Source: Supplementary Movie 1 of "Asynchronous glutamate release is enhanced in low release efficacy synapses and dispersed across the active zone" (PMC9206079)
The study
The authors image glutamate release from many presynaptic boutons of single pyramidal-type neurons in mouse cortical culture, to study the timing and amount of release at individual synapses.

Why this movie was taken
It illustrates how active boutons are identified. A wild-type neuron (16-21 days in vitro, 23-25 °C) sparsely expresses SF-iGluSnFR, a membrane glutamate sensor that brightens when glutamate binds. The cell is patch-clamped at the soma and driven with 51 action potentials at 5 Hz; postsynaptic glutamate and GABA receptors are blocked. The field is part of the axonal arbour. Top strip: raw fluorescence. Middle: band-pass filtered signal (background and slow drift removed). Bottom: cumulative maximal projection of the filtered signal, so it keeps the highest value reached so far at each pixel; it is shown in colour over a green image of the processes (colour scale not stated). A blinking square at top left marks action potentials. Acquisition was 4 ms per frame; imaged regions were about 259 x 23 µm. No clock or scale bar is visible; playback speed is not stated.

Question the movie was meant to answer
Does the glutamate sensor signal change during the stimulus train, and if so where and when?

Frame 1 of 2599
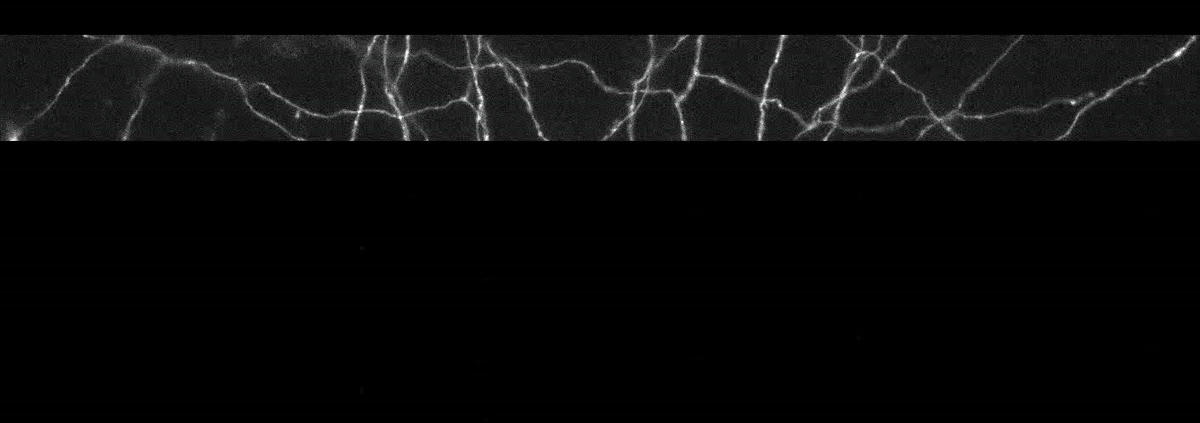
The axonal arbour of a single pyramidal-type neuron is at rest here, its thin branches crossing one another and swelling at intervals into bright varicosities that are probably presynaptic boutons. SF-iGluSnFR sits in the plasma membrane facing outward, so its resting fluorescence traces the axon itself. Brightness in the raw strip therefore mainly reports how much sensor-bearing membrane lies in a spot, and a bright swelling need not be a releasing one.

At glutamatergic boutons generally, an action potential opens voltage-gated calcium channels, and the local calcium rise triggers synaptotagmin- and SNARE-driven vesicle fusion within milliseconds. Glutamate then binds nearby sensor before diffusion and uptake clear it. Release is probabilistic, so a bouton can fail on any given spike.

The experiment will drive 51 spikes at 5 Hz from the soma, asking which boutons release, and when. Blocked postsynaptic receptors keep recurrent network activity from confounding the answer, and sparse expression assigns the sensor-bearing boutons to one cell.

No spike marker is visible yet, and the filtered and cumulative strips are essentially black, so no release is detected. A single frame, at the filter's starting edge, cannot exclude occasional spontaneous fusion.

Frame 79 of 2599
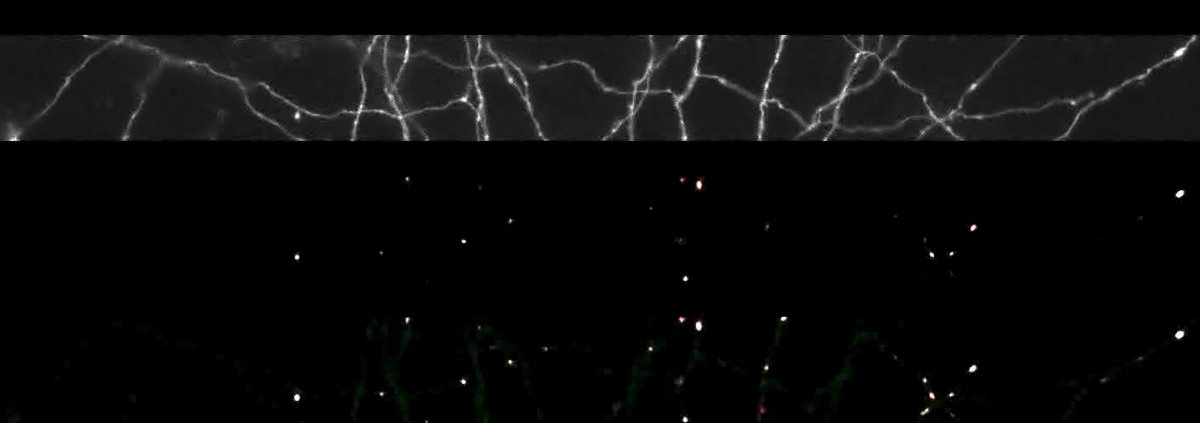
Boutons along the axon are now releasing glutamate in two brief, near-synchronous waves, driven by the first two spikes. SF-iGluSnFR lights up at scattered points by frame 27, fades almost completely by frame 66, then lights up again by about frame 76. At 4 ms per frame, that spacing of roughly 0.2 s fits 5 Hz, although no spike marker is caught in these frames.

The responding boutons differ between waves. Several answer both times, but one of the strongest boutons in the first wave, near the upper edge of a central branch, is dark in the second, when several bright new sites appear on neighbouring and more distant branches. This fits probabilistic vesicle fusion better than failed spike conduction, since sites on the same branches still respond.

The first-wave central bouton stays bright longest, still visible at frame 53. Its signal falls until frame 41 and then rises again by frame 46, about 90 ms after the spike, so a second, later fusion is likelier than slow loss of glutamate. Boutons at the branch crossing and on the oblique branch brighten between frames 26 and 31, within about 30 ms of the spike, so they belong to the ordinary wave rather than to delayed release.

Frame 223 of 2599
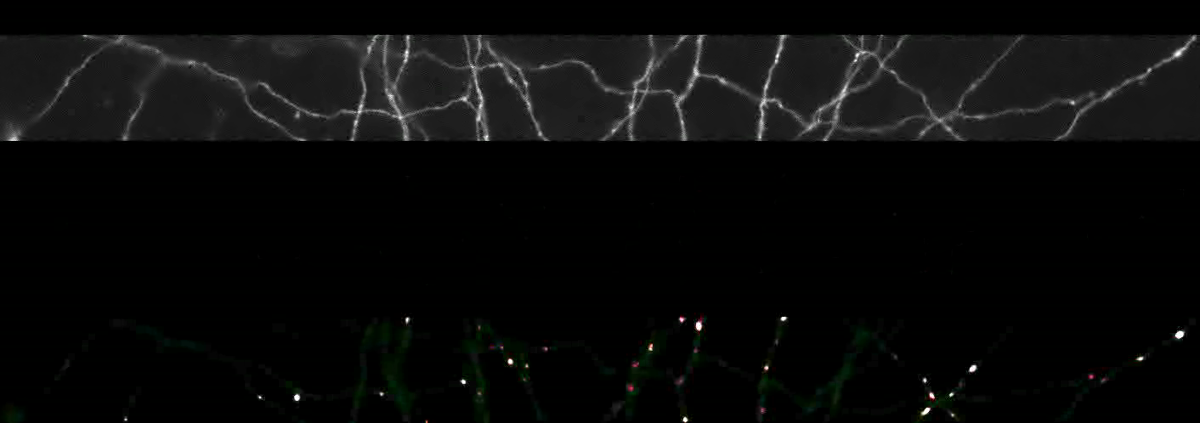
Boutons release in two more brief waves, peaking near frames 131 and 178, with near-silence between them, so the roughly 0.2 s rhythm persists and follows spikes three and four. The arbour is quiet again at about frame 221, as expected just before a fifth spike.

Individual boutons behave differently. One at the far end of the arbour answers spikes two, three and four; another on a central branch answers two and four but not three; and the large bouton near the upper edge, strong on spike two, then stays silent. Such intermittency fits probabilistic fusion, perhaps with vesicle depletion at the last site. Waves three and four are each weaker than the second but about as strong as the first, so they vary from spike to spike and do not show depression.

The cumulative map gains about a dozen sites. Two central ones peak within about 35 ms of their spikes, so they belong to ordinary evoked release. A bouton on the distant axon does something else: it answers the fourth spike, dims slightly, and rises to its maximum at frame 186, about 50 ms after the spike, so a second, slightly delayed fusion is probable there.

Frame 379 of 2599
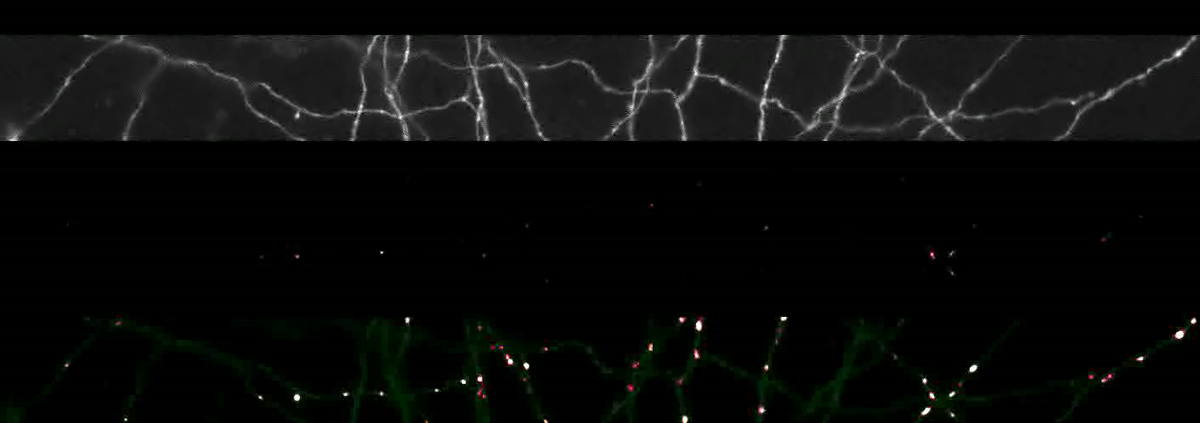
Boutons fire through four more spikes, the fifth to the eighth, in waves peaking near frames 226, 276, 326 and 376, with quiet or nearly quiet frames between. The spike marker lights at frame 371 while the filtered signal is still dark, and boutons are bright by 376, so the glutamate signal rises within 20 ms of the spike.

The mix of releasing boutons keeps changing. At 226 the large upper-edge bouton, silent on the two spikes before, fires strongly together with several boutons near the end of the distant axon, so its silence did not reflect lasting vesicle depletion. On one central stretch, a bouton strong at 276 is dark at 326, while others barely active or silent at 276 flash at 326. Along a shared thin branch, one bouton answers at 276 and 326, and its neighbours only at 376. Spikes therefore probably reach these branches, and failures more likely arise at the release step.

The oblique-branch bouton responds strongly at 226, 276 and 326, suggesting a higher release probability or more ready vesicles, then is nearly silent at 376. The eighth wave is the sparsest of these four even at its peak, with about nine clear sites, but one sparse wave fits chance as well as depression. The cumulative map gains several sites on central branches and the distant axon.

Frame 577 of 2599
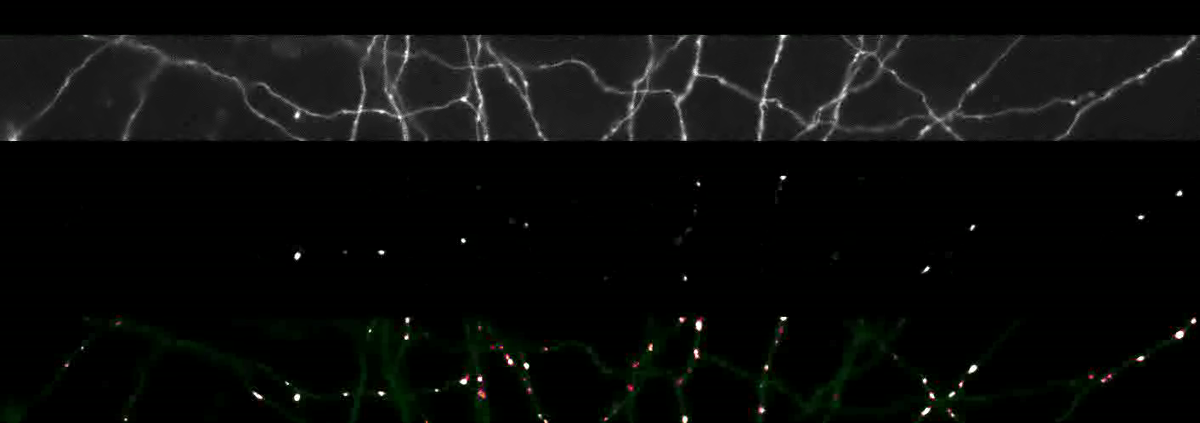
Boutons are still releasing vigorously about 2.3 s into the train, at the twelfth spike. Waves follow spikes nine to twelve near frames 426, 476, 526 and 576, and the two marked spikes at 421 and 471 each precede a wave by less than 20 ms. Between waves the filtered signal is nearly dark, for example at 511, so little release continues between most spikes. The sensor, not glutamate itself, sets that fading: glutamate leaves the cleft far faster than iGluSnFR reports (PMC9576736).

The wave at 476 is about as large as the second one, which argues against progressive depression after the sparse eighth response. The brightest boutons also flare in the raw fluorescence, so these responses are not just products of filtering.

At the branch crossing, four boutons answer at 476, but only the two outer ones clearly do at 576. The large upper-edge bouton is strong at 476, weaker at 576, while boutons on the left branch and distant axon answer both times. Persistent responders probably have higher release probability or refill their ready vesicles well; a few waves cannot separate these. The cumulative map gains about a dozen sites.

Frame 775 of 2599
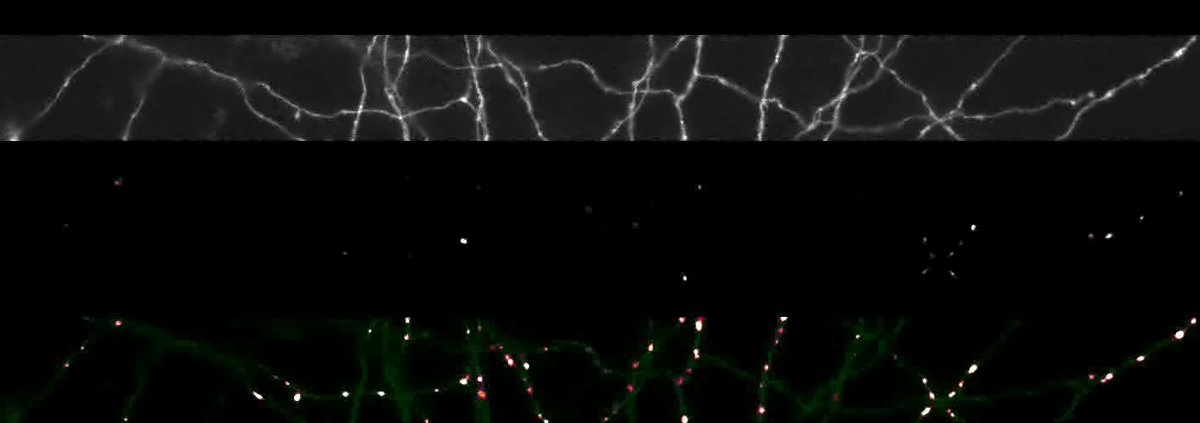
Boutons keep releasing in step with the train through four more spikes, to roughly 3.1 s, in waves peaking near frames 626, 676, 726 and 776. The third of these is the weakest so far and the fourth is strong again, so the number of boutons that succeed fluctuates without a trend.

Along one thin branch, the short side-spur bouton and one neighbour answer strongly at 576 and a second neighbour weakly. At 626 the second neighbour leads; at 676 the first answers clearly and the spur is dark; at 776 the bouton at the branch's far junction dominates while the spur and its neighbours are faint or silent. Because different boutons on that branch respond on different spikes, local failure of vesicle release remains likelier than conduction failure.

One bouton near the end of the distant axon answers the spike at about 719, starts to fade, then brightens again and at 741, about 90 ms after the spike, shines almost alone. A second, delayed fusion at the same bouton is the likeliest reading, so release is not confined to the spike-locked wave.

The cumulative map gains only a few sites and strengthens others, so most sites active enough to detect have already released.

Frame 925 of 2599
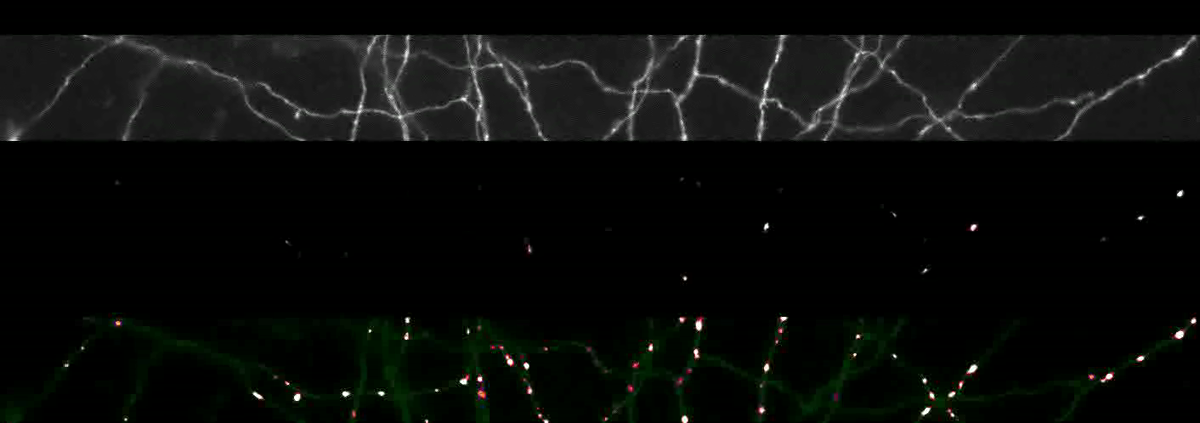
Boutons release through three more spikes, with waves at about frames 826, 876 and 921, so release stays locked to the 5 Hz train at about 3.7 s. Different boutons still carry each wave, which shows no overall decline.

Along the thin branch, the bouton at its far junction dominates at 776. At 876 it is almost silent while the spur bouton and its two flanking neighbours flash strongly, the spur brightening in raw fluorescence too; by 926 they are faint. Boutons near the end of the distant axon are nearly silent at 826, weak to moderate at 876 and strong at 926. Such recovery within a few spikes argues against lasting depletion or lost conduction and favours chance success or failure of fusion.

The oblique-branch bouton answers at 776, 826 and 926 but not at 876, so even a reliable site fails. After the spike at about 768 it does not decay with the others but climbs to a larger maximum at 791, in raw fluorescence too, about 90 ms after the spike. A delayed second fusion is therefore likelier than a slowly fading response. A thin-branch bouton does the same near 831-836. The cumulative map gains a site low on a neighbouring branch after 871, so rarely releasing boutons are still being revealed.

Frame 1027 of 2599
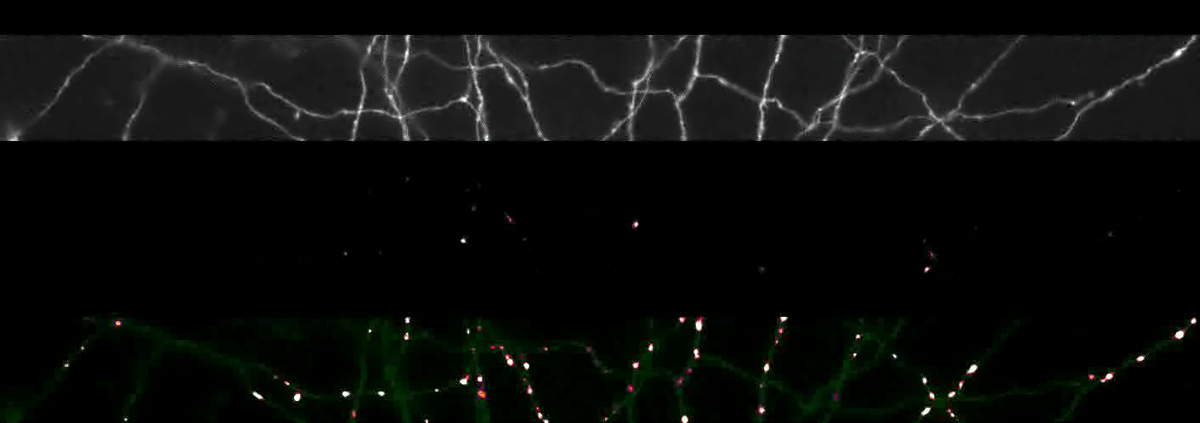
Boutons release through two more spikes, in waves near frames 971 and 1021, so transmission stays locked to the train at about 4.1 s, after 21 spikes. On the thin branch, the spur bouton and one neighbour flash on the first of these, the spur in raw fluorescence too, while the far-junction bouton is weak. On the second, the junction bouton answers and the spur is dark. On one steep branch, a bouton strong at 926 is dark at 976, when a neighbour nearer the upper edge fires. Sites on the same axon thus still succeed or fail separately, probably at the fusion step.

The oblique-branch bouton, strong at 926, stays dark through both later waves; chance failure or brief vesicle depletion could explain this.

Faint signals at 942 and 993 lie mainly at sites bright just before and disappear by about 960 and 1010, as the sensor's slow decay would produce, so no clear delayed release stands out here. The cumulative map gains a weak new site on a steep central branch at about 1021, so an almost silent bouton has released.

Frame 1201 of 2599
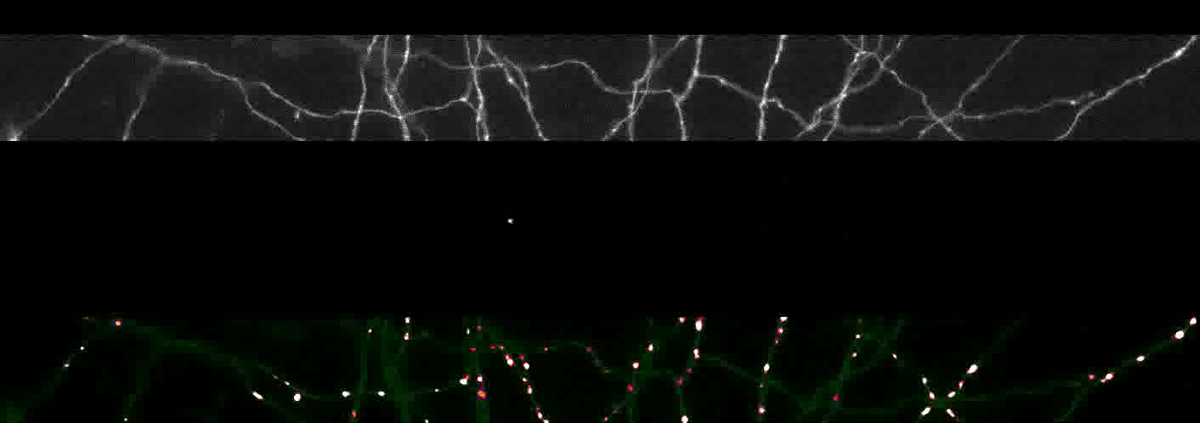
Boutons keep releasing at each of three more spikes, the 22nd to the 24th, in waves peaking near frames 1071, 1121 and 1171. The spike marker lights at 1066 and 1116 while the filtered signal is still dark: the neuron has just fired, and its glutamate response is bright within the next 20 ms. The signals at about 1086, some 80 ms after their spike, are therefore the decaying end of a strong wave.

The oblique-branch bouton, silent on the two spikes before, gives the largest response to spike 22 and answers again at 1171, so its lapse was temporary. Boutons on the distant axon also respond at 1171, and a few weak sites on the central branches reach new maxima in the cumulative map.

By 1201, about 140 ms after the 24th spike, one central bouton shines alone, although it was dark throughout that spike's wave; it brightens in raw fluorescence too. Fading cannot explain this. Delayed fusion driven by residual calcium, or a spontaneous fusion, probably does.

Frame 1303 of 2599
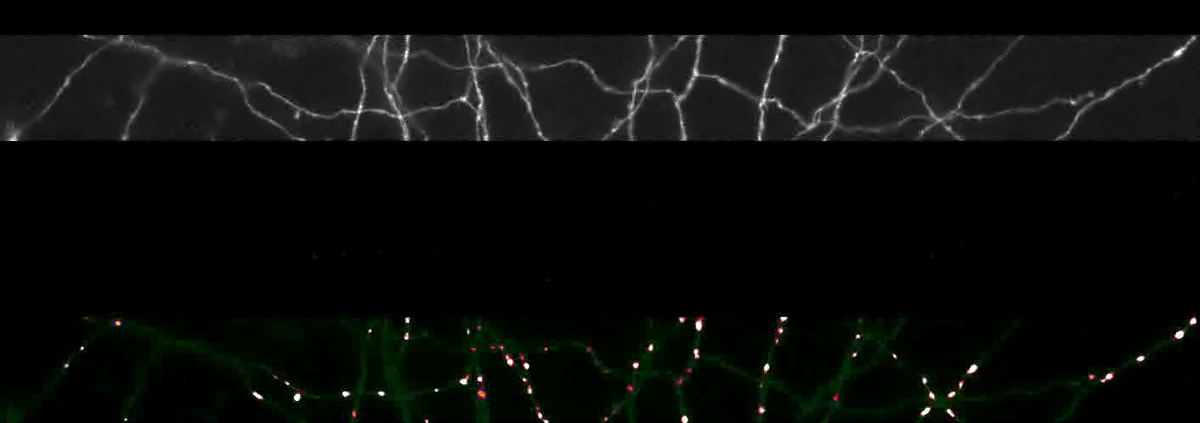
Boutons respond to two more spikes, still in step with the train at roughly 5.2 s, in waves peaking near frames 1221 and 1271. The sample near 1218 falls just as the 25th spike is fired, so its darkness is not a failure; by 1236 that wave has nearly faded.

In the second wave the oblique-branch bouton, the thin branch's far-junction bouton and one near the end of the distant axon respond strongly, while the spur is silent and its neighbours are faint. Transmission thus remains uneven across boutons.

Between these two waves release is unusually scattered in time. After the first has faded, the lower outer bouton at the crossing brightens again at 1241, a thin-branch bouton lights alone at 1246, and its neighbour at 1256-1261, roughly 100, 125 and 180 ms after the spike. Two of them had not clearly answered just before, so delayed or spontaneous fusion is probable. The distant-axon bouton, by contrast, stays bright at 1286 and is almost gone by 1291 without any rebound, as large responses do in this sensor. The cumulative map gains no obvious site.

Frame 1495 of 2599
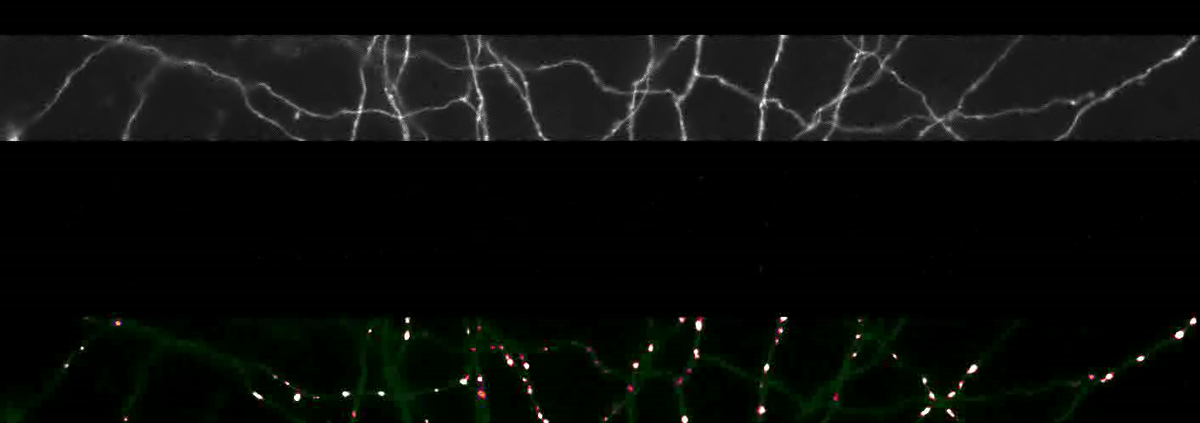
Boutons release on each of four more spikes, the 27th to the 30th, to roughly 6.0 s, in waves peaking near frames 1321, 1371, 1421 and 1471. The first engages about 17 sites, one of the broadest waves so far, and the second only about eight, followed by recovery, so the quiet of many sampled frames does not show depression.

At about 1366, two boutons shine strongly while nearly all others are dark: one on a steep central branch, which also brightens in raw fluorescence, and one on a neighbouring central branch. The 28th spike falls about 10 ms earlier, and both reach their maximum in the wave at 1371, so they are prompt responders to that spike. One bouton high on a left steep branch still stands out at 1431 because its response to the spike at about 1414 was the largest of that wave and is decaying.

Release also occurs outside the waves. The oblique-branch bouton answers the first spike, falls silent, then brightens alone at 1346-1351, about 130-150 ms after that spike, and a central bouton lights about 70 ms after the next. Both fit delayed or spontaneous fusion. The cumulative map gains a few weak sites and strengthens one on a left branch.

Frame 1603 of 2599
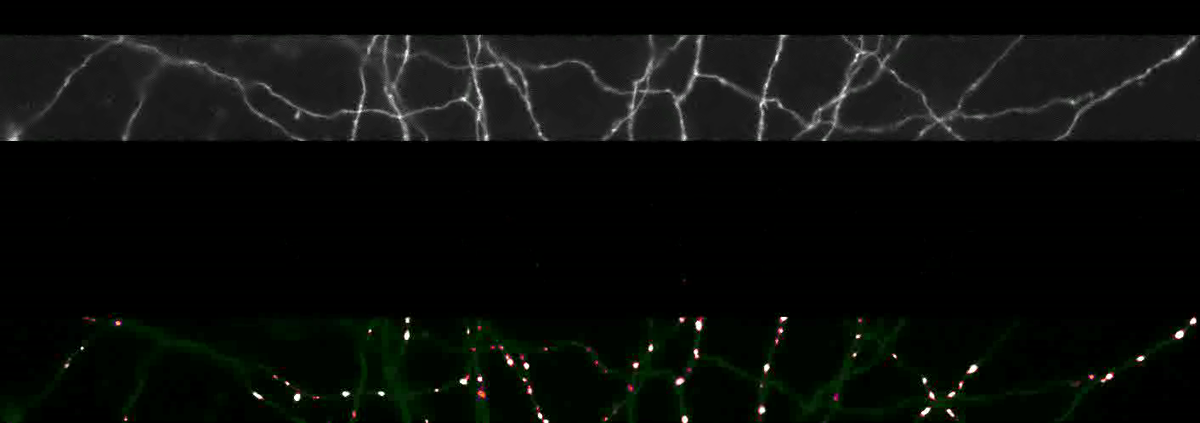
Boutons release on two more spikes, the 31st and 32nd, still locked to the train at about 6.4 s. The filtered signal is dark at about frame 1511, just before or at the spike, then about 15 boutons light up at 1516 in one of the strongest waves so far; by 1531 they are fading. The second wave is bright at about 1566, at a sparser set of some eight boutons. Depression has therefore not silenced transmission.

The oblique-branch bouton answers both spikes and brightens in raw fluorescence, falling dark between them. On the thin branch, the far-junction bouton and two others flash at 1566 while the spur is faint, so release remains uneven along one axon. The bouton near the end of the distant axon responds strongly both times, is still detectable at 1586 and is gone by 1603, decaying smoothly as a large response should.

Two sites fire late: one on a steep branch near the upper edge at 1536, about 90 ms after the spike, and a central bouton at 1591, about 110 ms after. The central one had answered promptly and had faded, so it probably fused a second vesicle. The cumulative map strengthens a central-branch site active in the first wave and gains a very weak one on the far left.

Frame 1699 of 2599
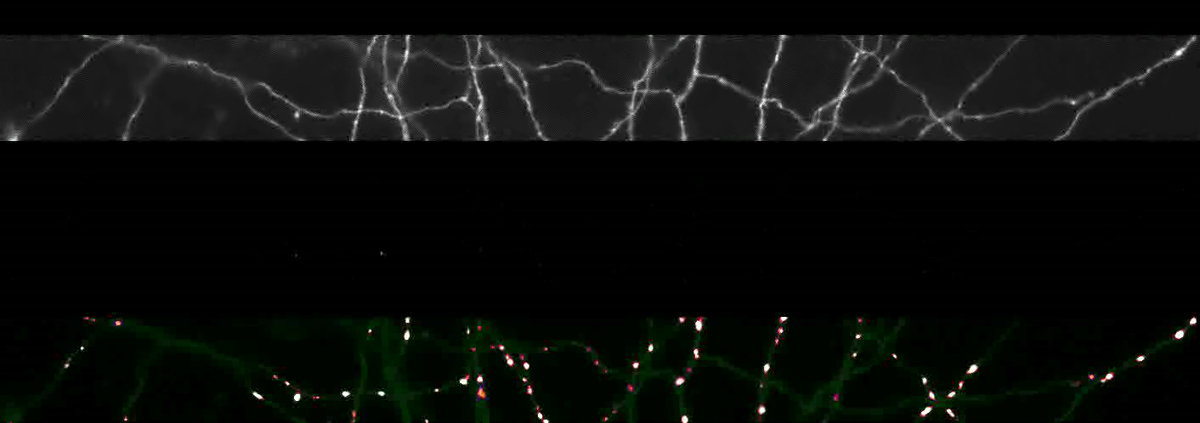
Boutons release on two more spikes, in brief waves at about frames 1616 and 1667, so transmission is still locked to 5 Hz at about 6.7 s. The filtered signal is almost dark by 1635 and 1651, and only faint, fading spots remain at 1683, about 75 ms after the second spike.

Boutons on the thin branch again take turns: at 1619 only one, close to a crossing with the steep branches, flashes clearly, whereas at 1667 it is silent and the spur and its two flanking neighbours fire. The spur also brightens in raw fluorescence. The large upper-edge bouton shines on both spikes, so earlier weak responses there did not reflect lasting vesicle depletion.

Just before the next spike, two thin-branch boutons glow outside the waves. The spur, dark again at 1691, brightens at 1696, and the bouton near the crossing at about 1701, some 135 and 155 ms after the spike. Because they rise after the others have faded, and the crossing bouton had not answered that spike, delayed or spontaneous fusion is probable. The cumulative map gains at most a very weak new site.

